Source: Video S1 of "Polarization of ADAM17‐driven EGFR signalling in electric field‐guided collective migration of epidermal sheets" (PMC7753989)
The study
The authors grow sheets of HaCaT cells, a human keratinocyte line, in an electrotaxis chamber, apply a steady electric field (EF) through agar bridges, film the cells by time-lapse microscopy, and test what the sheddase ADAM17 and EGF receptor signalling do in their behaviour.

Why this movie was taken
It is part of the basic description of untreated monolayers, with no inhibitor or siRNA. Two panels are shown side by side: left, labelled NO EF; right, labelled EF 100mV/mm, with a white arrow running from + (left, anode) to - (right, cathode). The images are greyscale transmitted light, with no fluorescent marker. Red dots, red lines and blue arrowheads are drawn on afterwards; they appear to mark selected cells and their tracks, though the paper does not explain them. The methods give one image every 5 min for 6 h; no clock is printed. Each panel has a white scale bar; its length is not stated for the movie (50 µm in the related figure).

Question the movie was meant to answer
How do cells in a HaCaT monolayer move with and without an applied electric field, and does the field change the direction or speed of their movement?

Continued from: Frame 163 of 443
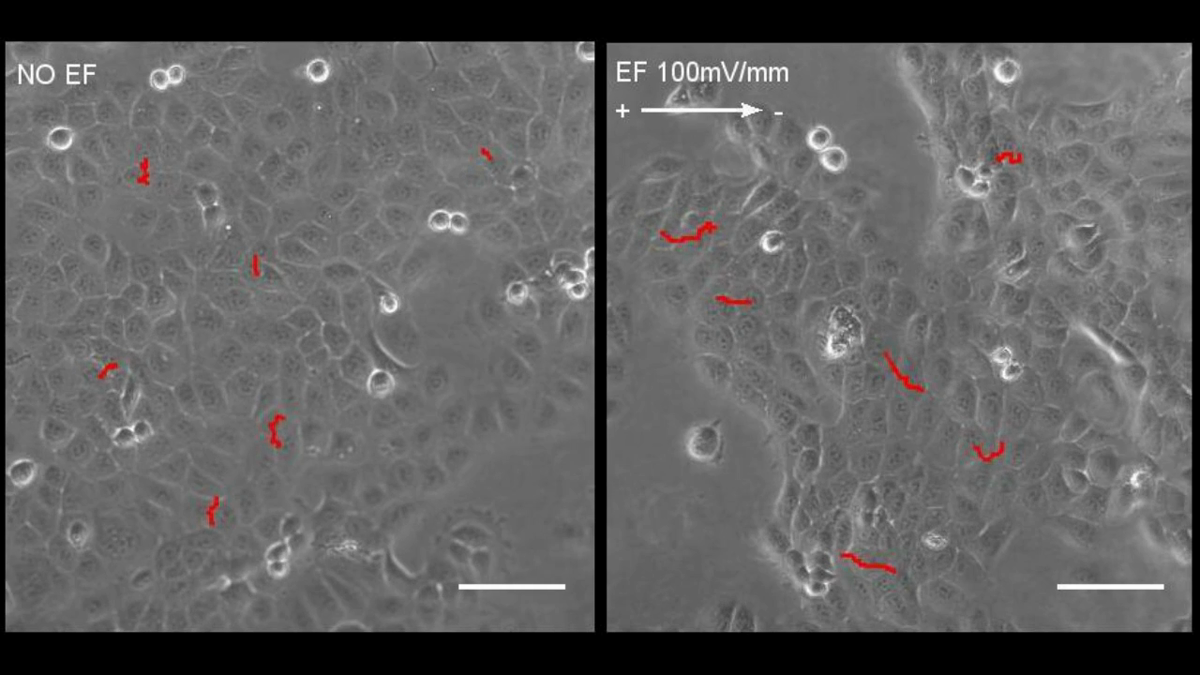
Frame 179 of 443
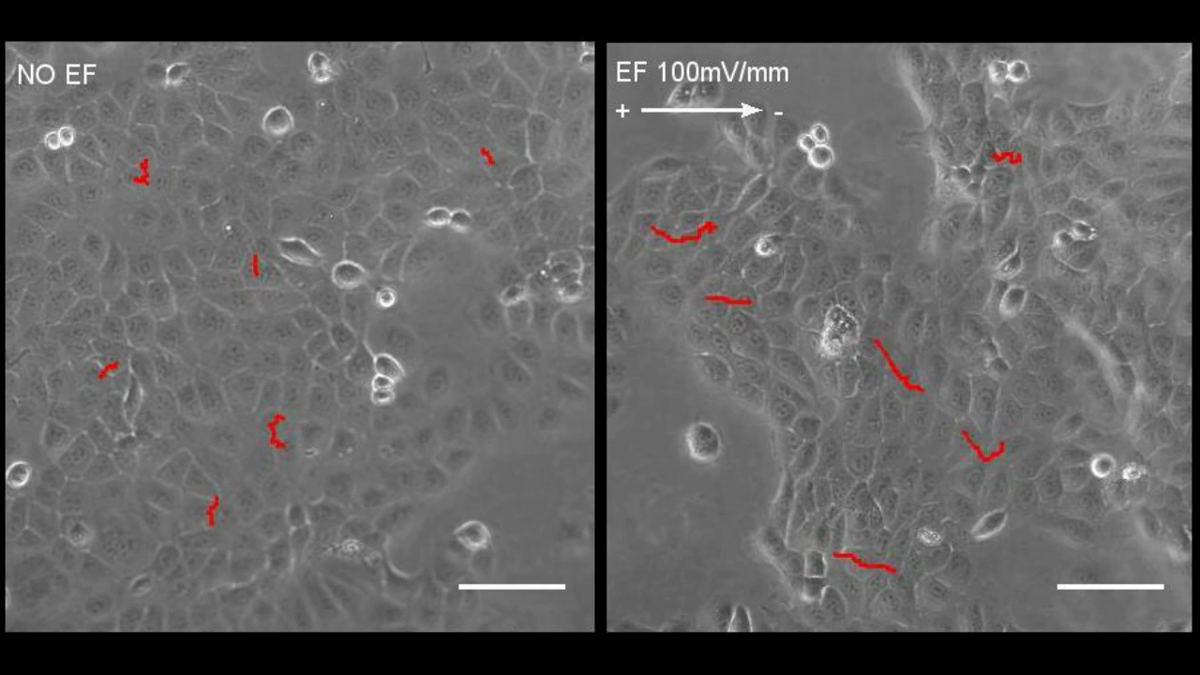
The field-exposed keratinocytes now share a direction more clearly: all six marked cells gain ground anodally, while control tracks barely change. The central and lower cathodal-side cells take some of the largest steps, both oblique. Because these two lie deep in the sheet, spreading of the nearest free-edge cells alone explains the motion less well. Collective pulling through junctions or anodal steering by the field remains possible, and anodal steering is what other work reports for HaCaT monolayers [PMC10365154].

Mitosis continues in both sheets. Without the field, three round cells split, while others newly raise their outlines and several earlier pairs flatten. With the field, the upper round cell divides, as does one of the neighbouring pair beside the gap; the other is still round, so their cell cycles are close but not synchronous. The two blebbed central daughters lose their refractile rims and settle into the sheet, supporting cytokinetic blebbing rather than death. Another blebbed cell nearby becomes two-lobed, probably by the same process.

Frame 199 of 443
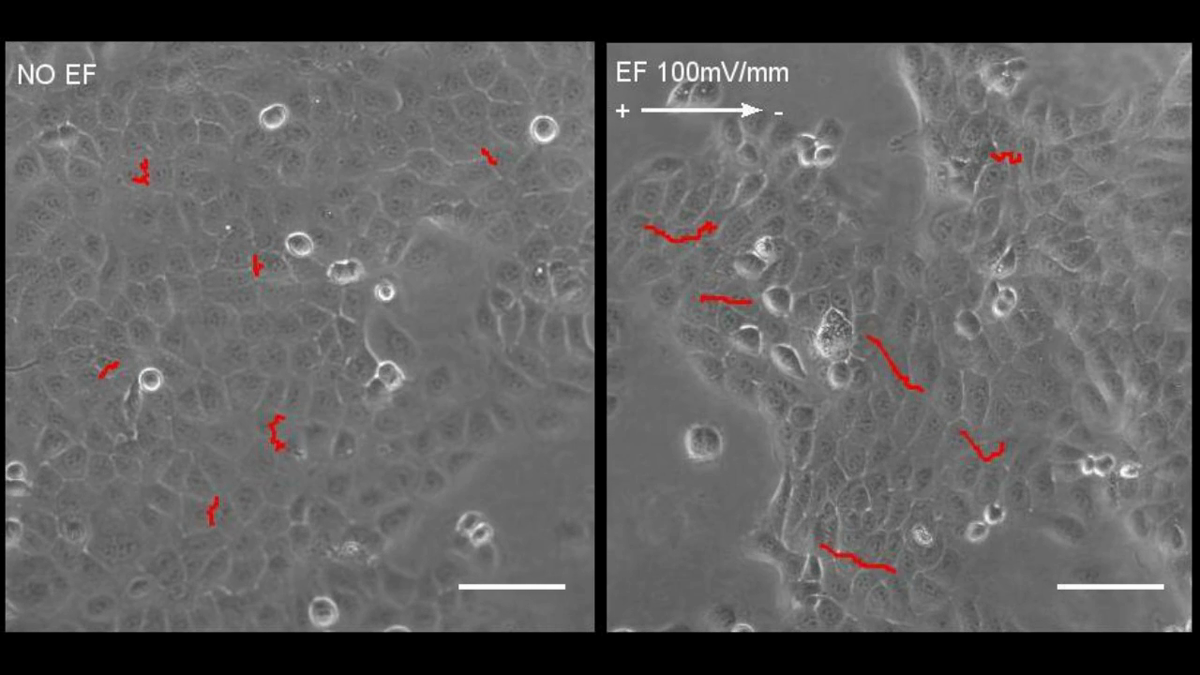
The field-exposed sheet keeps creeping anodally while a cluster of its cells enters what is probably mitosis. Around the debris clump, about five neighbouring keratinocytes go from flat polygons to raised, partly rounded bodies one after another within about 25 min. They may be related cells with similar cell cycles; none has split yet, so local contraction is still possible. On the cathodal side, a round cell and the lower spindle-shaped cell both divide, and another splits beside the central gap.

Without the field, two round cells also divide, others ball up quickly, and earlier pairs flatten. Division is therefore still active in both sheets.

Field-exposed tracks gain only small steps, largest in the lowest and central cells, while control tracks hardly change. The debris clump again shifts anodally and the isolated cell on open substrate does not, which supports sheet-borne movement. Mechanical pull and field steering remain unresolved, and no marked cell turns cathodally.

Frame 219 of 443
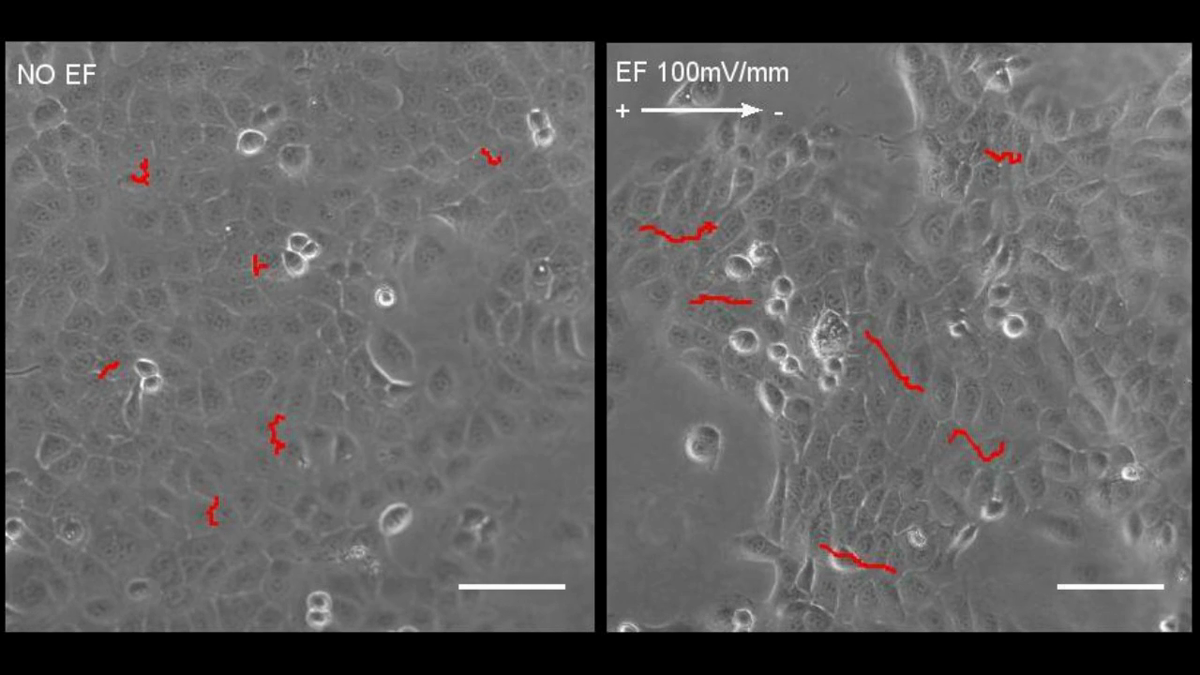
The cluster around the field-exposed debris clump was indeed entering mitosis: three of its rounded keratinocytes split one after another, below the clump, then above and beside it toward the anode. That makes local contraction without division unlikely for these three, while two others remain round. Their staggered cytokinesis fits related cells with similar cycles, though kinship is a guess. Farther toward the cathode, a flat polygonal cell becomes a refractile ball within minutes. Its neighbour turns two-lobed, then blebs and shrinks into small bright bodies, so it is probably dying, although blebby cytokinesis is not excluded.

Without the field, six round cells divide and at least three others ball up, so proliferation remains vigorous.

Field-exposed cells creep on: five of six tracks lengthen slightly anodally, the lower cathodal-side one by a new oblique turn. The lowest stalls as a cell beneath its track rounds up, perhaps the marked cell itself. Control tracks barely change, and no marked cell has reversed toward the cathode.

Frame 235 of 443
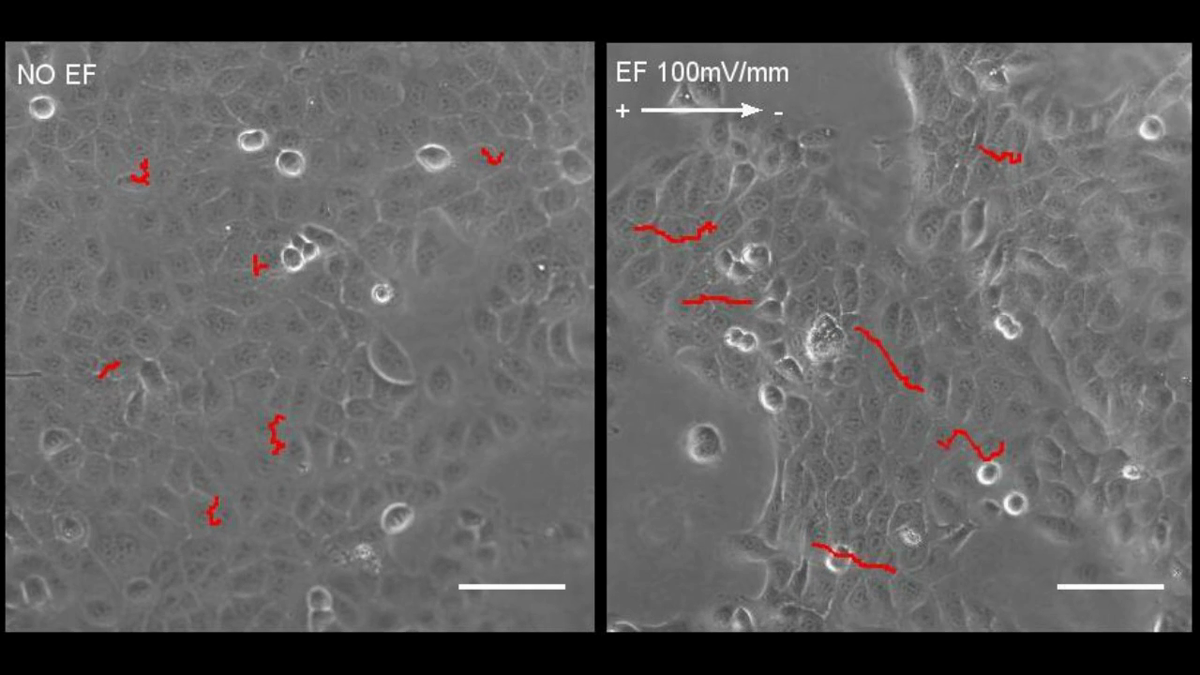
The whole field-exposed sheet keeps edging anodally while its cells pass through mitosis. All six marked cells gain a small step, including the lowest, which had stalled. Its track now ends clear of the round cell, which is therefore more likely a neighbour than the marked cell. The debris clump shifts with the sheet while the isolated cell on open substrate stays put, again arguing against stage drift.

With the field, three round cells split: one beside the second anodal track early, then one beside the debris clump and one on the cathodal side. Daughters around the clump flatten. Near the lower cathodal-side track, two adjoining flat keratinocytes ball up together within about 15 min, perhaps sisters with matched cycles. The nearby small blebbed bodies vanish, which fits death and clearance, though respreading daughters are possible.

Without the field, several cells round up, one from a barely visible outline, and earlier pairs flatten, but I see no clear new split. Tracks there hardly change.

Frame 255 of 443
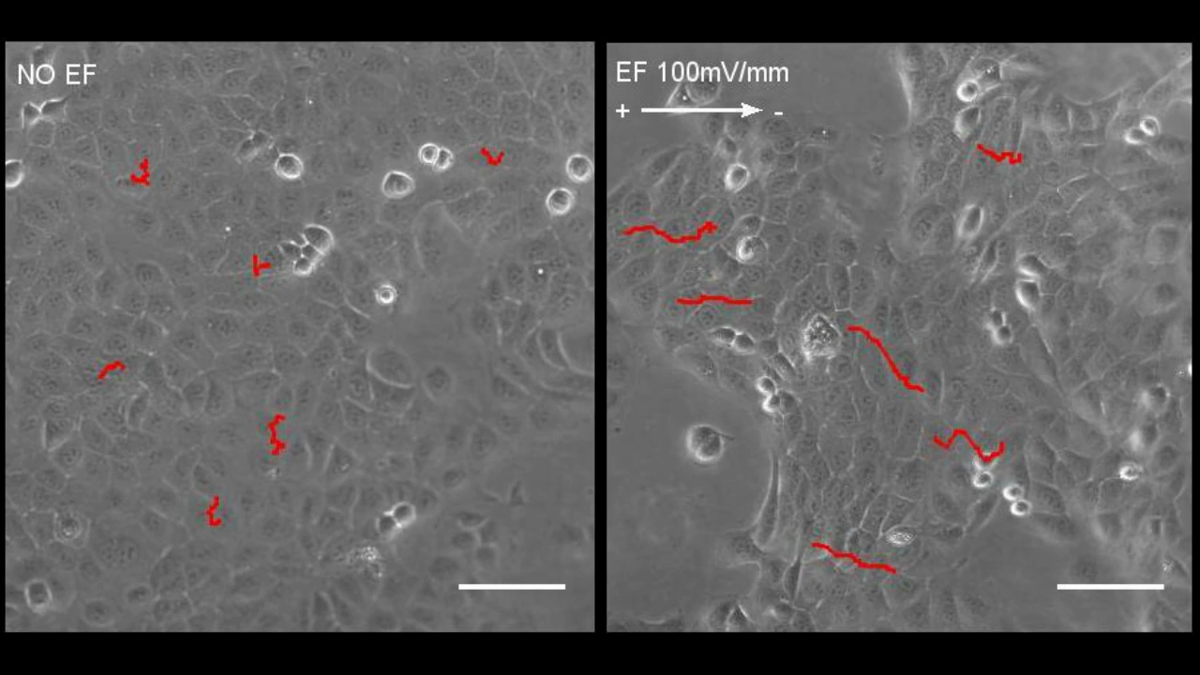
The paired round keratinocytes near the lower cathodal-side track now divide within about 5 min of each other, confirming that both were in mitosis and making matched cell cycles likelier, though not proving sisterhood. A round cell at the anodal free edge and one far on the cathodal side also split late. The first three put their daughters roughly across the field axis, while the fourth pair lies obliquely. A field might orient spindles, but so few cells cannot separate that from cell shape or edge tension.

Without the field, at least four round cells divide. Two resulting pairs soon lose their refractile rims, while several new cells ball up nearby, so proliferation still needs no field.

The field-exposed sheet keeps creeping anodally, but unevenly: the marked cell farthest toward the anode takes the largest step, the central one and the debris clump follow, and the uppermost and lowest nearly stall. Control tracks hardly change. Junction-transmitted pull fits this, but anodal field steering remains possible.

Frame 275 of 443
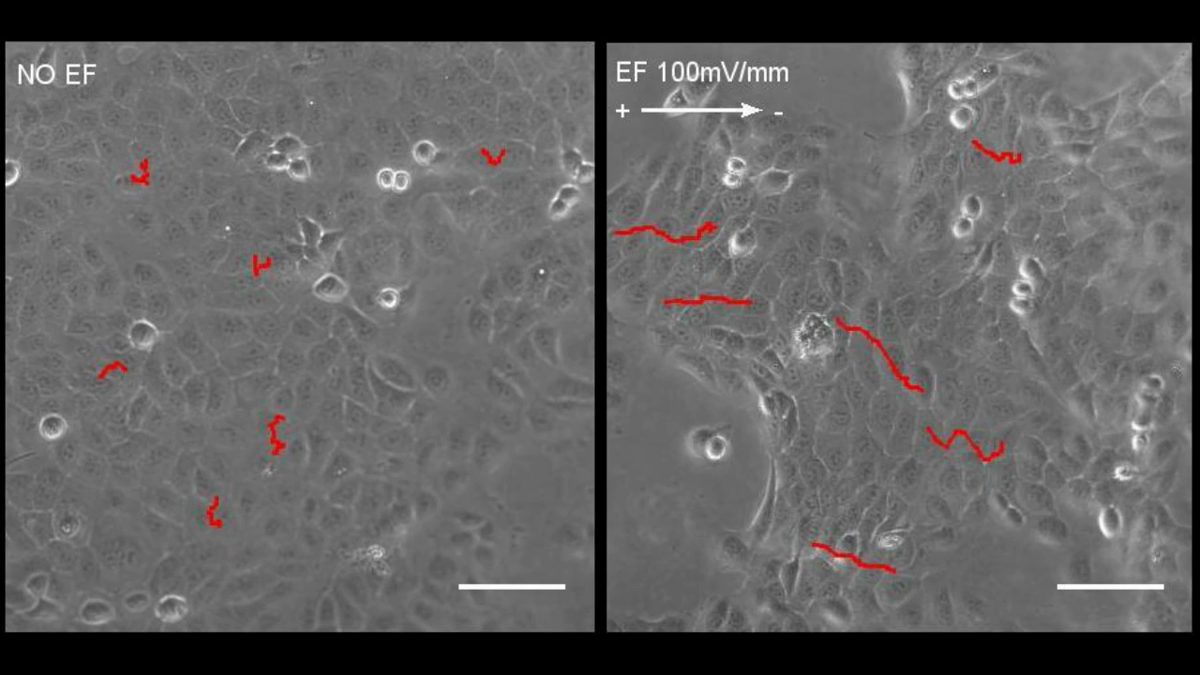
Division is brisk in both sheets and does not stop the field-exposed one from creeping anodally. With the field, at least five rounded keratinocytes split, near the anodal tracks, close to the uppermost track and across the cathodal side. Four of these pairs lie closer to across the field axis and one closer to along it. Earlier pairs varied, and cell shape or tissue tension could set these angles, so oriented spindles are only a possibility. The paired mitoses near the lower cathodal-side track respread, the first pair within about 20 min of splitting.

Without the field, at least five round cells divide, several more round up, and the cluster beside a marked cell flattens into pointed daughters, probably still tethered by matrix adhesions.

Five field-exposed tracks lengthen anodally, most in the two marked cells nearest the anode and the central one, while the lowest stalls; control tracks barely change. The isolated cell on open substrate becomes two-lobed, from division or death, so it is now a poorer check on stage drift.

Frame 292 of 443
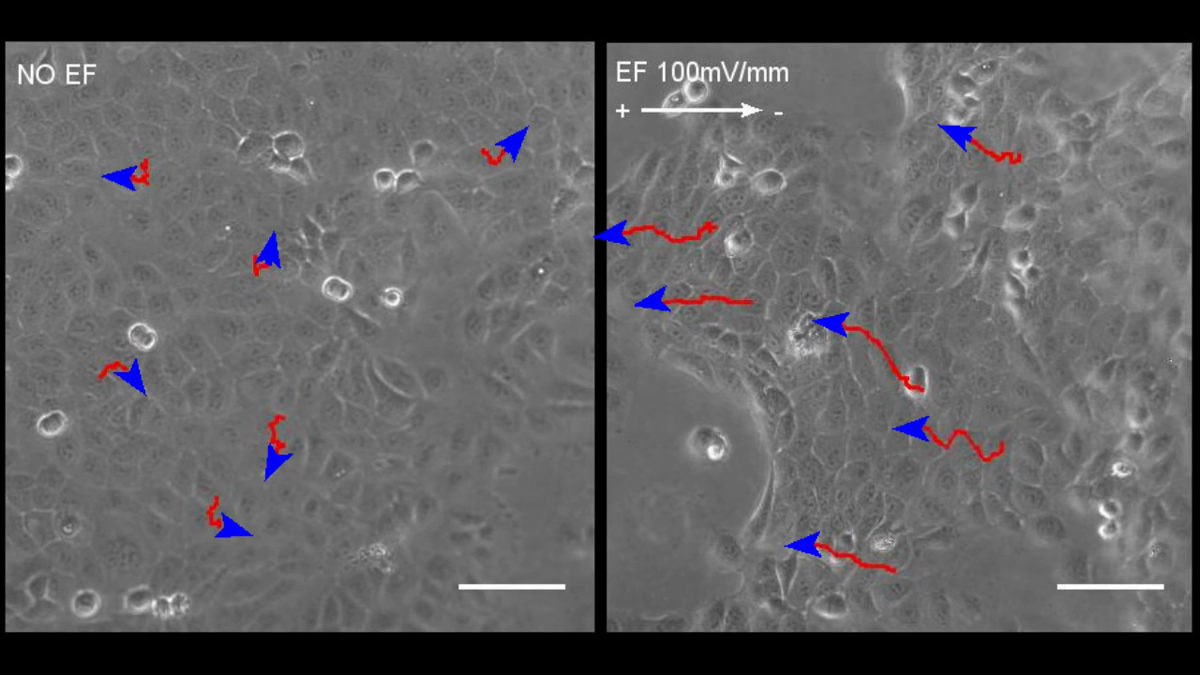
The field-exposed keratinocytes end this interval with a shared anodal displacement, while the unstimulated ones have wandered without a common heading. The arrowheads added now summarise this: all six field-exposed cells point anodally, the six controls in different directions. Net paths span about half to one scale bar with the field and roughly a third or less without it, so the field-exposed cells travel farther and straighter. Cells on the cathodal side of the sheet have moved at least as far as those nearer the anodal edge, so spreading of the edge alone does not explain it. Field-guided polarity, shared through junctions, is now a strong reading, and the direction matches that reported for HaCaT monolayers [PMC10365154], though open substrate could still contribute.

Fresh creep continues at its earlier slow pace. Daughters on the cathodal side flatten as adhesions probably re-form, another cell there splits, and one at the central track's start rounds up. Without the field, one cell divides with blebbing, and three round cells elongate, probably entering anaphase.

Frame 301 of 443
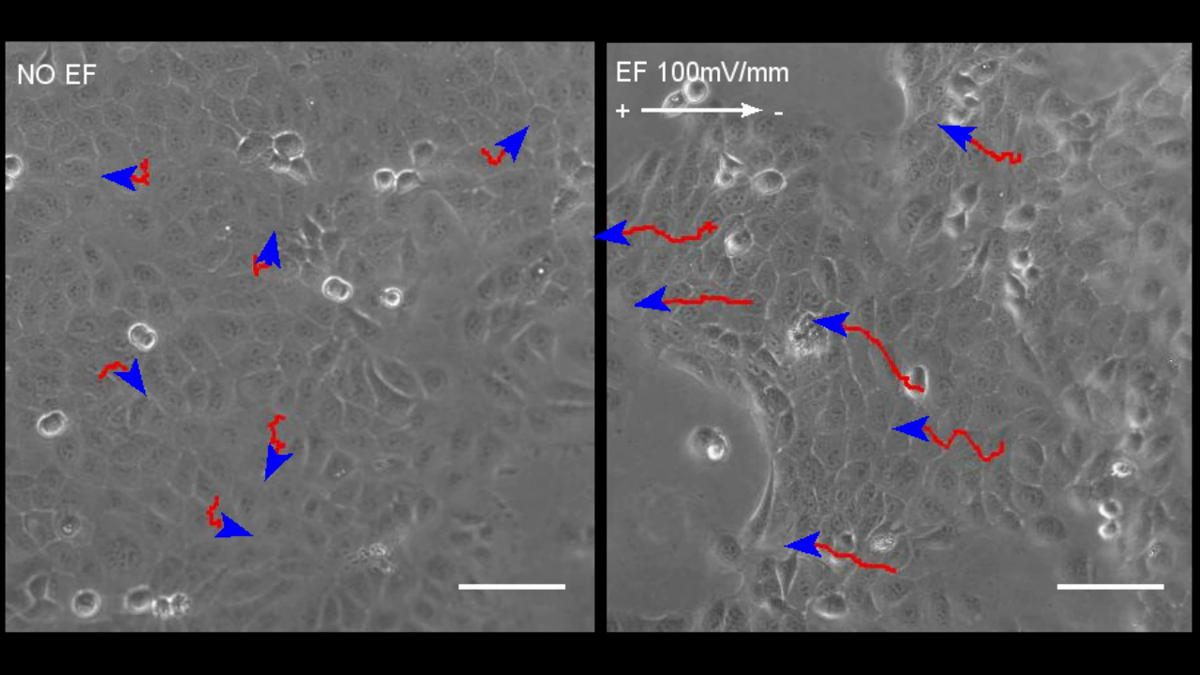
Neither keratinocyte sheet changes over this interval, and the stillness is almost certainly a held final image rather than arrested cells. In both sheets, round and elongating cells that looked close to splitting keep exactly the same outline. The blebbed cells, the flattening daughters and every track end are also unchanged. Living mitotic cells passed from rounding to cytokinesis within tens of minutes throughout this movie, and it is implausible that two separate populations would stop at the same instant.

So this interval says nothing new about migration, and the lack of movement should not be read as the field losing its effect or the cells becoming jammed. It does support recording having ended near the previous note, after 73 images, which at one every 5 min make the stated 6 h. The shared anodal displacement under the field stands, with a contribution from the free edge not fully excluded.

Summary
HaCaT keratinocytes crawl by actin-driven protrusion on matrix adhesions, while cell-cell junctions can share traction across the sheet. The movie holds 73 images at 5-min spacing, four frames each, so 6 h end near frame 290 and a held final image follows. Both sheets divided throughout: cells rounded, split and often respread within tens of minutes. Without the field, marked cells jittered, ended 0.2 to 0.35 scale bar from their starts with no common heading, and the sheet as a whole showed no net drift along the field axis. With the field, almost the whole sheet drifted anodally, barely in the first 40 min and then steadily at roughly 0.15 bar per hour, about three quarters of a bar in all. The six marked cells ended 0.5 to 1 bar from their starts. The sheet-borne debris clump moved the same way while an isolated cell stayed put until it changed shape after about 5 h, so stage drift is unlikely. Marked cells that divided did not abolish this collective movement.

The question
Unstimulated keratinocytes wander without a shared direction, whereas field-exposed cells move persistently toward the anode. That direction, opposite to the cathodal response reported for other keratinocyte cultures [PMC4437307], is the one reported for HaCaT cells and monolayers [PMC11763975, PMC10365154]. The displacement accumulates through frames 87, 163 and 235 and is clear by 292; frame 301 only repeats it. Net displacement is about three times larger with the field, so directed progress is faster; instantaneous crawling speed was not measured. The movie clearly shows a difference between these two sheets, but it has six selected cells and one view per condition, with unequal open space. Edge spreading alone is a poor explanation, because cells on the cathodal side moved at least as far as those near the anodal edge. The study's other movies add support: untreated field-exposed monolayers again go anodally, while cells treated with the ADAM17 inhibitor TAPI-2 or the EGFR inhibitor AG1478 lack a common heading. Reversing the field would be decisive. Nothing in this movie itself tests ADAM17 or EGFR.

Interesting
Cells bordering the anodal gap stretch along a smooth, concave edge by frames 235-301 instead of sending out obvious leader fingers. The middle of that edge advances only about a quarter of a bar while cells behind it move about three quarters, so the interior packs up against it. Interior cells probably crawl under their own polarity rather than being towed, and an actomyosin cable may tension the edge. In other HaCaT sheets, fields made edge cells extend leader pseudopodia toward the anode [PMC10365154], so this edge may be unusual. The shape and the lag are visible, the mechanism a guess. Live actin imaging, traction microscopy and laser cutting of the edge would test it.

Neighbouring keratinocytes sometimes enter mitosis within minutes of each other, notably the pair near the lower cathodal-side track and the cluster around the debris. They may be sisters with matched cycles, or local signals may coordinate them. Confidence is moderate for clustering, low for cause. Lineage tracing with a FUCCI cell-cycle reporter, compared against randomised timing, would separate these.

Late field-exposed divisions more often place daughters across the field axis than along it (seven of nine measured in frames 249-277), but earlier ones varied widely. Over about forty field-exposed pairs, roughly half lie within 30 degrees of across and a fifth within 30 degrees of along, a modest bias with no measured control. The field, cell shape or sheet tension could orient spindles; confidence is low. Blinded measurement of all division angles in both sheets, with the field rotated relative to the edge, would test this.

